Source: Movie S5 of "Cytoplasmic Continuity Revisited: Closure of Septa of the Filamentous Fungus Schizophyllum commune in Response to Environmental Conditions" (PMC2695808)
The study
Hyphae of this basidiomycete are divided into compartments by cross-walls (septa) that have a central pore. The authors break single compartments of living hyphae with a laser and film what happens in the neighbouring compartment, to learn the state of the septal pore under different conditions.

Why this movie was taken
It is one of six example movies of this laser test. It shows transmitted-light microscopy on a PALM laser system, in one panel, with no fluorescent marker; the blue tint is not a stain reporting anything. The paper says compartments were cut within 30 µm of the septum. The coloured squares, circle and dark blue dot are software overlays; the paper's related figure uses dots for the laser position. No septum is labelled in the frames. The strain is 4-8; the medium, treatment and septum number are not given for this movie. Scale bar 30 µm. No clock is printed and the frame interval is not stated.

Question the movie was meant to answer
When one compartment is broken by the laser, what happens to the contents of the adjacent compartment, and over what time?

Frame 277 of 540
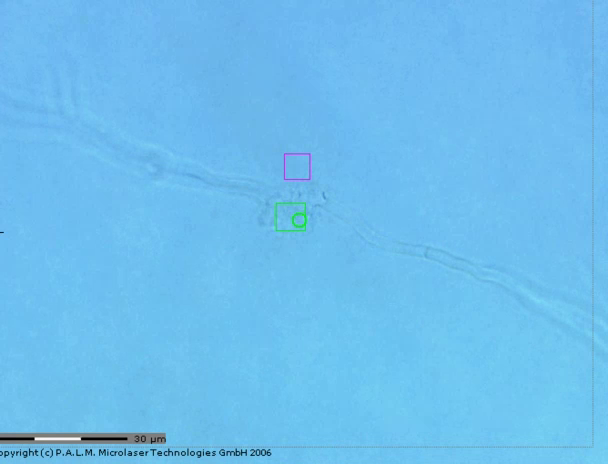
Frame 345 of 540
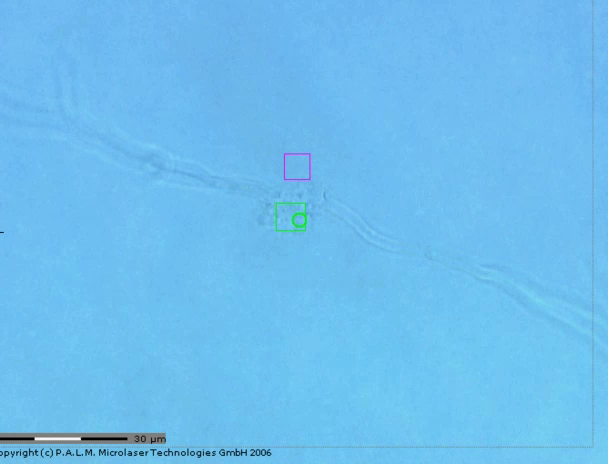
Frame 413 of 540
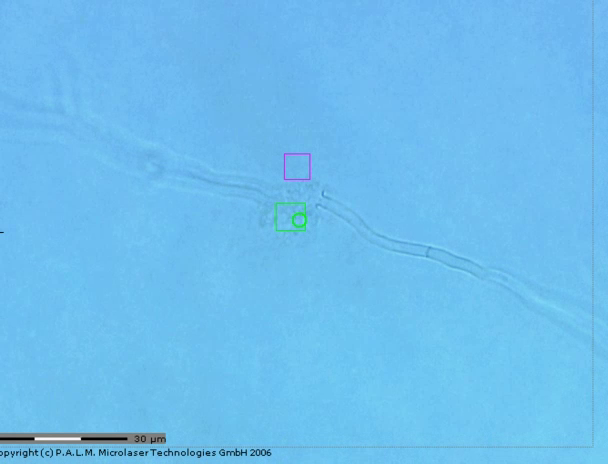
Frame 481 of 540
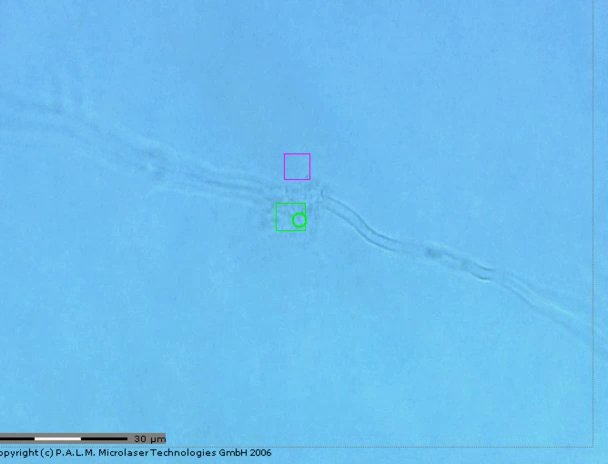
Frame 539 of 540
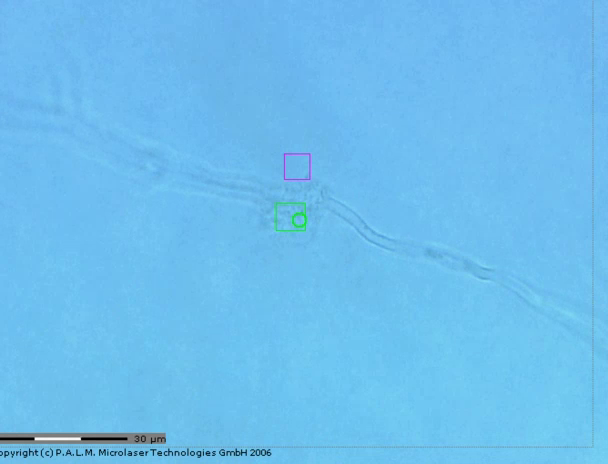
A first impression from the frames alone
Outflow stops late, just as dark cytoplasm packs against the intact side of the septum. Seen: a clear body slides toward the septum from about frame 420, slows and stops by about 475. A dark mass 3-4 µm long builds up between it and the septum, and both then hold their places. Known: basidiomycete septa have a pore with a cap that is reported to plug it. Inference: a pore that was open at wounding became blocked only after most of the dense contents had gone. If so, closure is slow and perhaps driven by the flow itself, rather than an instant valve. Exhausted pressure, or cytoplasm simply collecting at the septum, would look similar.

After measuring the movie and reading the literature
Late stop of leak with cytoplasm at cross-wall
In one movie of a cut fungal thread, a vacuole in the intact neighbouring cell drifted toward the cross-wall, slowed and stopped about 3 µm short of it behind a patch of dark contents; whether the pore was plugged or the flow simply ran out was not tested.

When one compartment of a Schizophyllum hypha is cut, the intact neighbour can leak through the septal pore. The first reader proposed that in Movie S5 the leak stops late, as dark cytoplasm packs against the intact side of the septum, and that closure may be slow and flow-driven. The tests that would decide this (restored pressure, a flow tracer, a pore marker) cannot be run on these files.

What is seen, in one septum of one movie, holds. A vacuole approaches the septum at about 0.8 px per frame until frame 450, slows to 0.3, and is still by about 482, 3-4 µm short of the septum. Motion in the neighbour drops to that of the empty tube. The dark zone between grows from a 5 px septum band to 15-16 px. Focus shifts in the same frames. At frames 154-190, where focus is similar though not identical, the band is 5-6 px and the adjoining zone is not dark. So the zone is probably real material whose contrast is partly optical.

Some measurements cut the other way. Raw summed darkness did not grow as the gap shrank, so the contents may have been concentrated and not added. After frame 500 the zone pales a little and the vacuole edge drifts back about 2 px. A vacuole that lay against the septum at frames 372-393 vanished within about three frames, and another body was moving by 420, so a halt can be temporary. The last one is watched for only about 60 frames.

The cause is untested. The vacuole's advance implies a conducting septum (inference), but a blocked pore and exhausted pressure are not separated: septum shape and tube width are flat within a coarse resolution.

The full pattern repeats in none of the five other movies. S3 shows a halt and retreat of a front without a comparable dark mass; S4 is confounded by focus, S6 is too small to judge, and the closed septa S1-S2 were only looked over.

The source paper already calls this septum open and slowly closing with major spilling, and cites plugging material and the pore cap. Figure 2 shows neither the late stop nor the packing. Flow-driven plugging is an old idea for ascomycete Woronin bodies, and wound-induced protein accumulation at the pore is known. Two closely related pore-cap papers were not readable. The slow stop is largely the authors' own result; the stopping kinetics and dark zone are a small added detail.

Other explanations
1. Pressure exhausted with the pore still open; contents settle at the septum (about 30%). For: gradual deceleration; septum shape changed by no more than 0.5-1.5 px from frame 205 to 455; tube widths on both sides similar, 9-10 px. Against: these gauges are too coarse and fail when defocused; dense contents lie at the septum as flow stops. Not excluded.
2. Pore sealed by a septal plug or the pore cap, with the cytoplasm merely stopping behind it (inside the 50%, not separable). For: plugging material and a proposed role for the cap are reported for basidiomycetes. Against: nothing at the pore is resolved.
3. Temporary obstruction by a vacuole or organelles (about 15%). For: the vacuole held at the septum at 372-393, then released. Against: the final stop outlasts that visible interval (about 60 versus 20 frames), though the earlier arrival is hidden by defocus.
4. Dark mass is only a defocused septum (about 5%). For: focus shift at 440-475 and imperfect early match. Against: 5-6 px band early versus 15-16 px late; the vacuole stop is a position measurement and does not rest on contrast.

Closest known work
Nearest: PMC2695808 (opened, source): same movie; reports slow closure after major spilling. Left as new: the stopping kinetics and the 3-4 µm dark zone, in one septum.
PMC5656841 (opened at passages): laser rupture in an ascomycete; the septum bends toward the wounded cell, a Woronin body seals the pore, and flow-driven 'flushing' is discussed as an older hypothesis. Differs: rapid seal by a Woronin body, an organelle of ascomycetes.
PMC10023807 (opened at passages): proteins accumulate at the septal pore after wounding in Aspergillus oryzae; says the Agaricomycotina pore cap limits leakage. Differs: ascomycete, no packing zone described in the passages read.
PMC2690989 (opened at passages): Woronin body tether and protoplasmic bleeding in Neurospora; indirect.
PMC5745230 (abstract only): bulk flow may flush Woronin bodies into the pore.
van Peer 2010 and van Driel 2008 (pore cap protein in pore plugs) seen only as references; not read, and they could already cover this.

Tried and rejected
Septum curvature as a pressure gauge: change within 0.5-1.5 px, uninformative. Wall spacing as a turgor gauge: 9-10 px both sides, fails when defocused. Integrated darkness as mass: raw sum roughly constant, lumen-relative contrast grows; the two disagree on accumulation versus concentration and brightfield grey level is not mass. Cross-correlation velocity: unstable, and it returned an 8 px shift at 480-510 when the edge track shows no movement; not used. Many near-duplicate frames, so rates are per file frame; no real time is given. S3 as a full repeat: rejected after checking its profile.

